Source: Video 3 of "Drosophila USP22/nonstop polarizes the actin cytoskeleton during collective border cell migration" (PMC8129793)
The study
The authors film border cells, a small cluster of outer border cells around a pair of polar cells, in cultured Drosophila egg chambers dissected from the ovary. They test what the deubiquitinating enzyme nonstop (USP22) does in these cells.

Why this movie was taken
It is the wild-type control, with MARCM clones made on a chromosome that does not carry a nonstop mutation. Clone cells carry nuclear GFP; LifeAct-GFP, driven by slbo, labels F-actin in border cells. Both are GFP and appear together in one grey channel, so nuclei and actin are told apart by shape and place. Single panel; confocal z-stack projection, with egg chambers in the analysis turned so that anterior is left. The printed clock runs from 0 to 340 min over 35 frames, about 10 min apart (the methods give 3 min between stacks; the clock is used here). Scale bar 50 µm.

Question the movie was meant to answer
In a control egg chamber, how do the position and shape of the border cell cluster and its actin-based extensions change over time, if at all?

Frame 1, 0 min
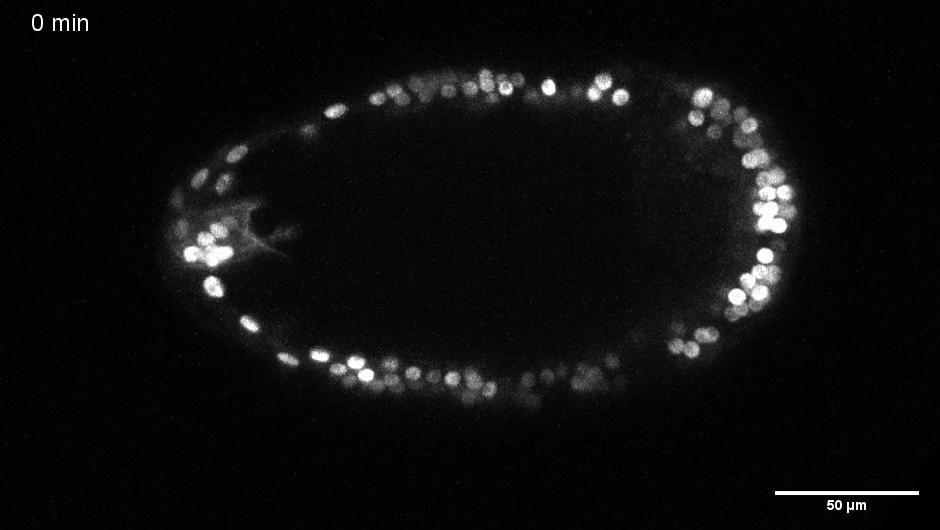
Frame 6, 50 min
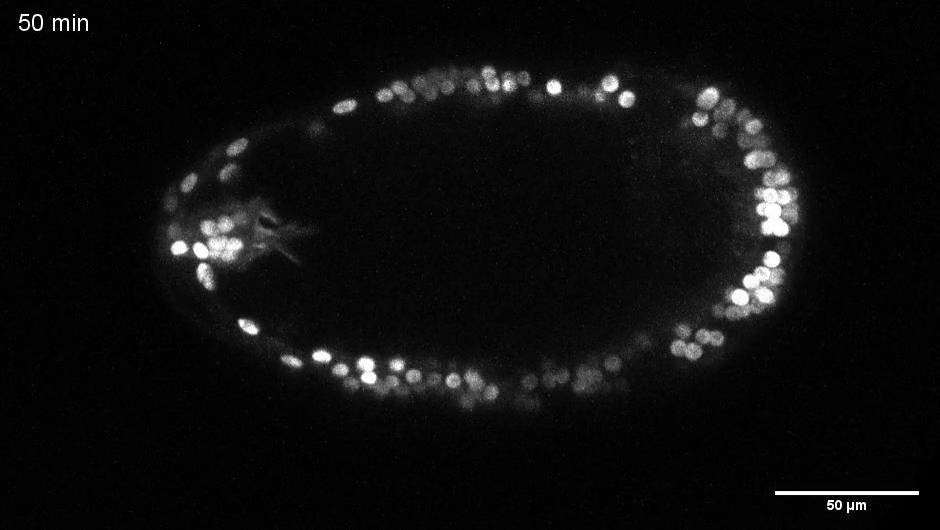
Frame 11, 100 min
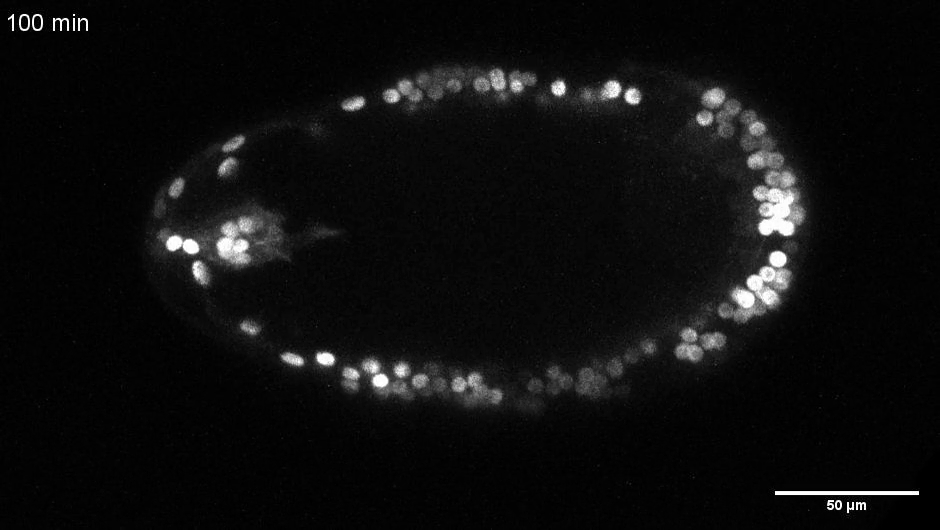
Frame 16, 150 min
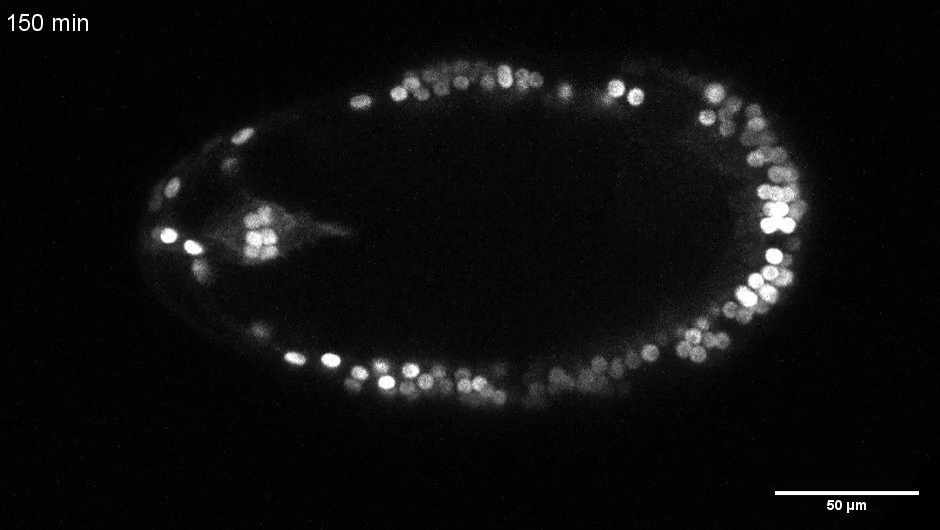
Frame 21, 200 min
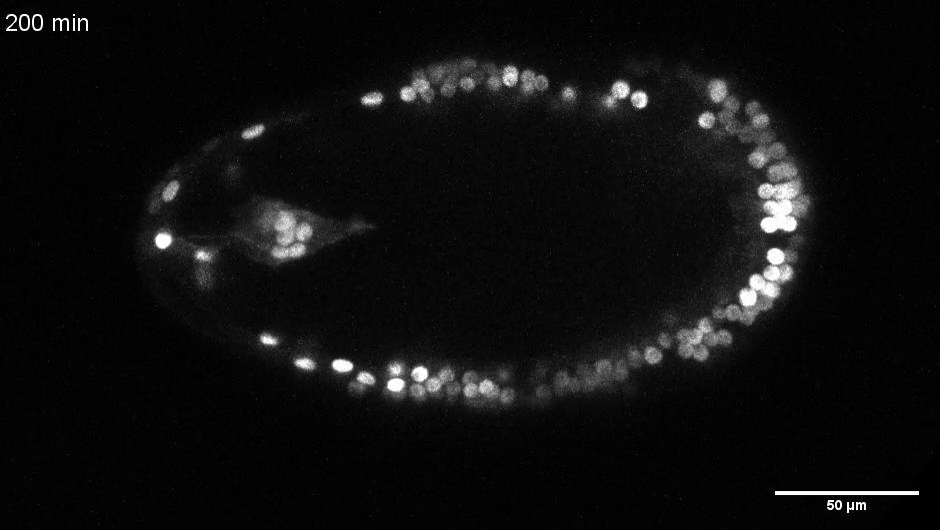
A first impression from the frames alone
Labelled nuclei pass from the rear of the cluster to its front half, leaving a large nucleus-free rear. The frames show the GFP nuclei behind most of the F-actin signal at 0-110 min, near mid-body by 150-200 min, and packed in the front half from about 240 min, with a broad dim rear body. The notes suggest contractile flow or rearrangement. A further explanation comes from the labelling: nuclear GFP marks only clone cells, whereas slbo-driven LifeAct, if it is not clone-restricted, labels all outer border cells. The empty rear may therefore hold one or more unlabelled, non-clone border cells. Inference: either cells have changed places so that clone cells lead and a non-clone cell trails, perhaps owning the tether, or nuclei moved forward within their own cells. In this control both genotypes should be equal, so any sorting would be chance and gives a baseline for mosaic experiments.

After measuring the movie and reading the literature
Labelled nuclei leave the cluster's rear unlabelled
In one control movie the labelled nuclei of a migrating cell cluster shift slightly forward and then back to the middle, never lying in its rear third once its outline is clear, perhaps because cells there lack the nuclear label.

The deciding tests, a marker for all nuclei, single-cell outlines and z-stacks of this cluster, cannot be run on a one-channel projection. What follows describes one cluster, and its cause is untested.

Part of the observation holds. Once the outline is clear of the anterior epithelium (frames 17-35), bright nuclei are absent from the rear third in 19 of 19 frames, with 0 of 89 detections there. Earlier, they sit behind a broad actin-rich front: 12-16 um separate the leading nucleus from the body's front in frames 5-8, against 4-7 um in frames 17-27. Before frame 17 the rear edge is unreliable.

The claimed passage into the front half is weaker. From frame 17 to 35 there is no net shift (rho -0.01). Position rises to frame 27 and then tends to fall back. All detected nuclei lie in the front half in only 3 of 19 frames. The nucleus-free rear widens from 7 to about 16 um and shrinks again to 9-13 um, while the distance to the leading tip changes little. Stretching of the rear along its tether accounts for much of this, though body length does not recover steadily.

The labelling suggests why the rear looks empty. Nuclear GFP marks clone cells only; LifeAct is a separate slbo transgene. In Video 1, where all nuclei are marked, the rear third contains nuclear spots in 9 of 9 frames. A dark rear LifeAct pocket of nuclear size appears in 11 of 16 frames and never in front. However, it is fully enclosed in only 2 of those frames, and the front is a weak control. Also, about six bright nuclei already equal the mean outer-cell number in Fig. 2B, so an unlabelled rear cell is likely rather than shown (about 60%). A dim blob lies ahead of the bright group at 4 early positions and behind it at 6 later ones. If it is a single nucleus, the cluster turned in depth, but it is lost between.

The shift was seen in 0 of 4 other movies. Video 1 shows no forward drift, and mutant Video 5 has its brightest signal at the rear in 9 of 9 sampled frames.

Fig. 4A displays a comparable late still without comment, and nuclear GFP was masked before analysis. Mosaic clusters with unlabelled nuclei appear in Fig. S2. The text says cells alternate positions. Three-dimensional tracking in PMC5382290 already shows leading cells reaching the rear by rotation or neighbour exchange. Nothing new in kind remains.

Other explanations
Contributions can overlap.
1) Body reshaping only (rear stretches on tether, then recovers; broad front narrows): 50% as main cause of the excursion. For: body length 24 um (frame 17), 33 um (25-26); rear gap falls again; tip distance nearly constant. Against: length does not fall steadily, 25 um at frame 31 but 34 um at frame 35.
2) Rotation or tilt in projection: 40% contributor. For: 16-20 slices 2.5 um apart; dim blob ahead at 4 of 4 early and behind at 6 of 6 mid positions; nuclear array turns. Against: the blob is lost in frames 16-18, and body width is steady at 20-25 um.
3) Neighbour exchange with non-clone cells: 20%. For: known in border cells (PMC5382290). Against: no unlabelled cell can be tracked; no net shift in frames 17-35.
4) Nuclei moving forward inside their cells, all outer cells labelled: 20%. For: six bright nuclei are about a full set of outer cells. Against: V1 nuclei occupy the rear; no cell outlines to test it.
5) Segmentation artefact: 10% for the whole; high for any frame 1-16 fraction.

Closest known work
Nearest: PMC5382290 (opened in part): 3D tracking of border-cell nuclei; a leading cell may later be at the rear or side through rotation or neighbour exchange. Same system and behaviour, with all cells labelled, in 3D. What is left here is one chance clone pattern, nothing new in kind.
PMC9519887 (opened in part): tracks border-cell nuclei as GFP-free voids and measures angular velocity before delamination; different stage.
PMC6718686 (opened in part): LifeAct live imaging, rear myosin in detachment, nucleus-to-tip distance; no nuclear shift in passages read.
PMC8129793 (source, opened): see above.
PMC9556596: search result only, not opened.

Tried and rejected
Lasting forward shift after frame 17: not found (rho -0.01). Front-half packing to the end: rejected (3 of 19 frames with all detections in the front half). Reading the rear pocket as an unlabelled nucleus: unproven (enclosed in 2 of 11 frames, absent by the rule in 5 of 16). Threshold masks for frames 1-16: unreliable. Automatic dim-blob finder: jumps between objects; replaced by hand positions, which are selected by eye. Background box in a check fell on epithelium; replaced in a check. Exact nuclear counts: 4-6 by overlap.

